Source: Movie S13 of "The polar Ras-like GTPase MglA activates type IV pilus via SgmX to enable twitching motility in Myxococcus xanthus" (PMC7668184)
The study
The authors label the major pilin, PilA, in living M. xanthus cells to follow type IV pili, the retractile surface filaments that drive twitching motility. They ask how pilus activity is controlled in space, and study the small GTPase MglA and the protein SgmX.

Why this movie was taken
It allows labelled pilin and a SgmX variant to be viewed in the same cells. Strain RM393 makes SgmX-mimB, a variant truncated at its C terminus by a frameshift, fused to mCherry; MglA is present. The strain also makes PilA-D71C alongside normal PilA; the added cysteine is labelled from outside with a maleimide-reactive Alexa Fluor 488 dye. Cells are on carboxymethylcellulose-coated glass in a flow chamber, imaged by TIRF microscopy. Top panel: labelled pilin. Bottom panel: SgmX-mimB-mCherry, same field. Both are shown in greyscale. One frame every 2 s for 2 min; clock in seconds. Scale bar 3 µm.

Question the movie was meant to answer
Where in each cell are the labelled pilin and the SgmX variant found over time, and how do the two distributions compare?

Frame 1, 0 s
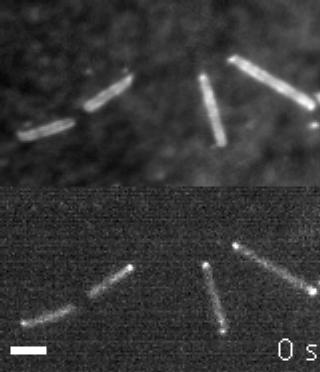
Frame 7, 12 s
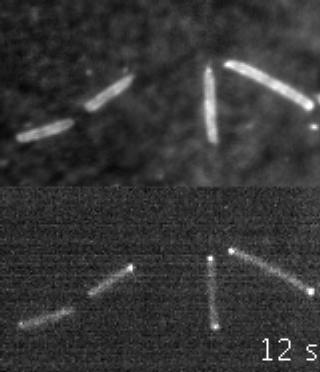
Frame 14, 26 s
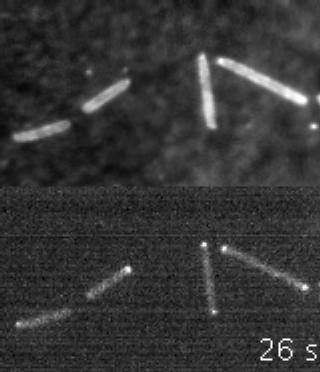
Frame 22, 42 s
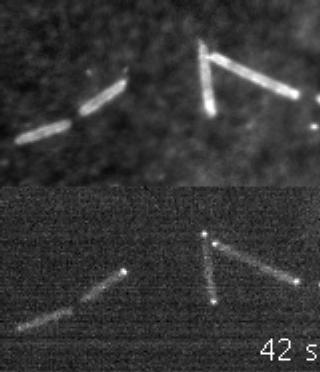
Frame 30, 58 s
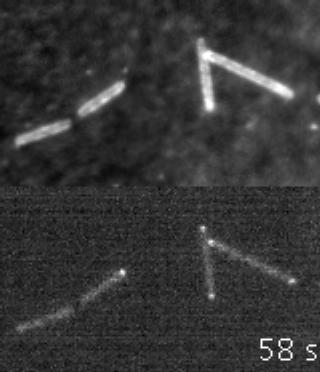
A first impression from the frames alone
Short end-to-end pair carries SgmX-mimB only at the outer poles, while longer cells are bipolar. Frames: through the movie each short cell has one SgmX-mimB cluster at its outer pole, bright in the upper cell and weaker in the lower. The facing poles stay near body level, and pilus candidates also appear only at the outer poles. The two longer cells keep clusters at both poles. Inference: the pair may be recent daughters whose outer poles are old and whose facing poles are new, so the truncated protein would reach a pole only with age or after a maturation step. A shared occupancy rule would then explain both the unipolar and the bipolar cells. The pair could also be unrelated cells that happen to line up.

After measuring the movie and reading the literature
Two short neighbours lack SgmX where they face
In one pair of short bacteria lying end to end, a pilus-activating protein sits only at the two far ends, while two longer neighbours carry it at both ends; freshly divided ends that have yet to mature could explain this, but no division was filmed.

The test that matters, following a division and timing SgmX at the new poles, cannot be run: none of these movies shows one in this strain. What follows rests on one pair of cells.

Myxococcus builds pilus machines at both cell ends and normally uses one. SgmX turns them on; its mimB truncation escapes MglA control and usually occupies both poles. In this field both short cells carry the truncated protein only at their far ends (2 of 2), and both longer cells carry it at both ends (2 of 2). Over 61 frames the outer focus exceeds the body by 96 grey levels in the upper cell and 33 in the lower, while the facing poles read -1 and -2.5. Synthetic spots were recovered there, so a focus like the lower cell's would have been seen; a several-fold dimmer one would not. The facing ends were within the illuminated layer. The accompanying claim that pilin protrudes only at outer poles is weak: it holds with a generous cell mask (7 outer against 0 facing cell-frames) but not with a tight one (36 against 25).

Are they sisters? They are the two shortest cells and match in length. Their x steps correlate (r=0.43, p=0.001), and none of the other five cell pairs does. But y coupling is borderline, slower y motion of the lower cell follows an unrelated cell as well, the gap fluctuates between 1 and 2 µm, and the authors chose this field to show both patterns. Length alone fails: the shortest cell of Fig. 4C has two foci. The other two movies of the variant each contain one complete long cell, bipolar.

The source paper counts about 14% one-focus cells (n=686), names uni- and bipolar cells in this movie's legend, and suggests that MglA-independent polarity may be inherited from division. The closest precedent is PilQ, which becomes visible at new poles on average 20 min after division and rises for 60-90 min, leaving some short cells unipolar. What remains new is the same pattern for SgmX-mimB in one pair. Full-length SgmX finds a pole without PilQ, so another landmark could be limiting.

I commit to recent daughters with immature new poles at about 50%, chance alignment of unipolar cells at 30%. The distribution is seen; sisterhood, pole age and delay are untested. Time-lapse through division with a PilQ or FrzS marker would decide.

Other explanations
1) Unrelated unipolar cells in line, about 30%. For: about 14% of cells of the variant have one focus (Fig. 4D, n=686), and two unipolar cells meeting end to end show outer-outer by chance 1 time in 4; the field was selected. Against: matched length and correlated x steps.
2) Unipolarity set by polarity regulation and not pole age, about 15%. For: without the MglA/MglB/RomR system roughly 70% of mimB cells have one focus (Fig. 3J, n=823), so the variant is not always bipolar. Against: does not predict mirror symmetry.
3) Optical or sensitivity artefact, about 5%. For: dim facing foci (below about peak 20-40) would be missed, and the lower cell's facing end is dim early. Against: green fills the facing ends, injected spots are recovered, and the absence is present from frame 1.
For the correlated steps only: flow or shared dragging instead of a sister link. For: the y correlations noted above. Against: no correlation with the fixed spot in x (0.00) or with the longer cells' x steps; the upper cell does share some y jitter with the spot (0.36).

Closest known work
Nearest: PMC10653833 (opened). Same: M. xanthus, a polar pilus component weak or absent at new poles of short daughters, symmetric in long cells, shown by time-lapse. Differs: PilQ secretin. Left as new: the same pattern for SgmX-mimB, in one pair, without a filmed division.
PMC7668184 (source, opened): same variant, uni/bipolar fractions, division-inherited polarity proposed; no short-pair or facing-pole pattern found.
PMC7519303 (opened): SgmX needed for pili; machine assembly starts with PilQ at the new pole; no SgmX-mimB pole-age data in passages read.
PMC11580455 (opened): SgmX domain map and co-regulators; nothing on new poles in passages read.
PMC5285504 (title and opening only): pilus machinery at future division sites in Pseudomonas.

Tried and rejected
Bleaching: foci fade by about 20-30%, but facing poles lack a focus from frame 1. Drift: a fixed spot stays within about 0.3 px SD. TIRF tilt: green at body level near facing poles. Length rule: contradicted by the shortest cell of Fig. 4C. Outer-only pilin: not robust to the mask. Newborn length from S7: segmentation too fragmented; its bar gives cells of about 3-5 µm, so absolute lengths were not compared between movies. Pilus pull: the upper cell moves about 15 px (1.2 µm) toward its empty facing pole, so its occupied pole trails.

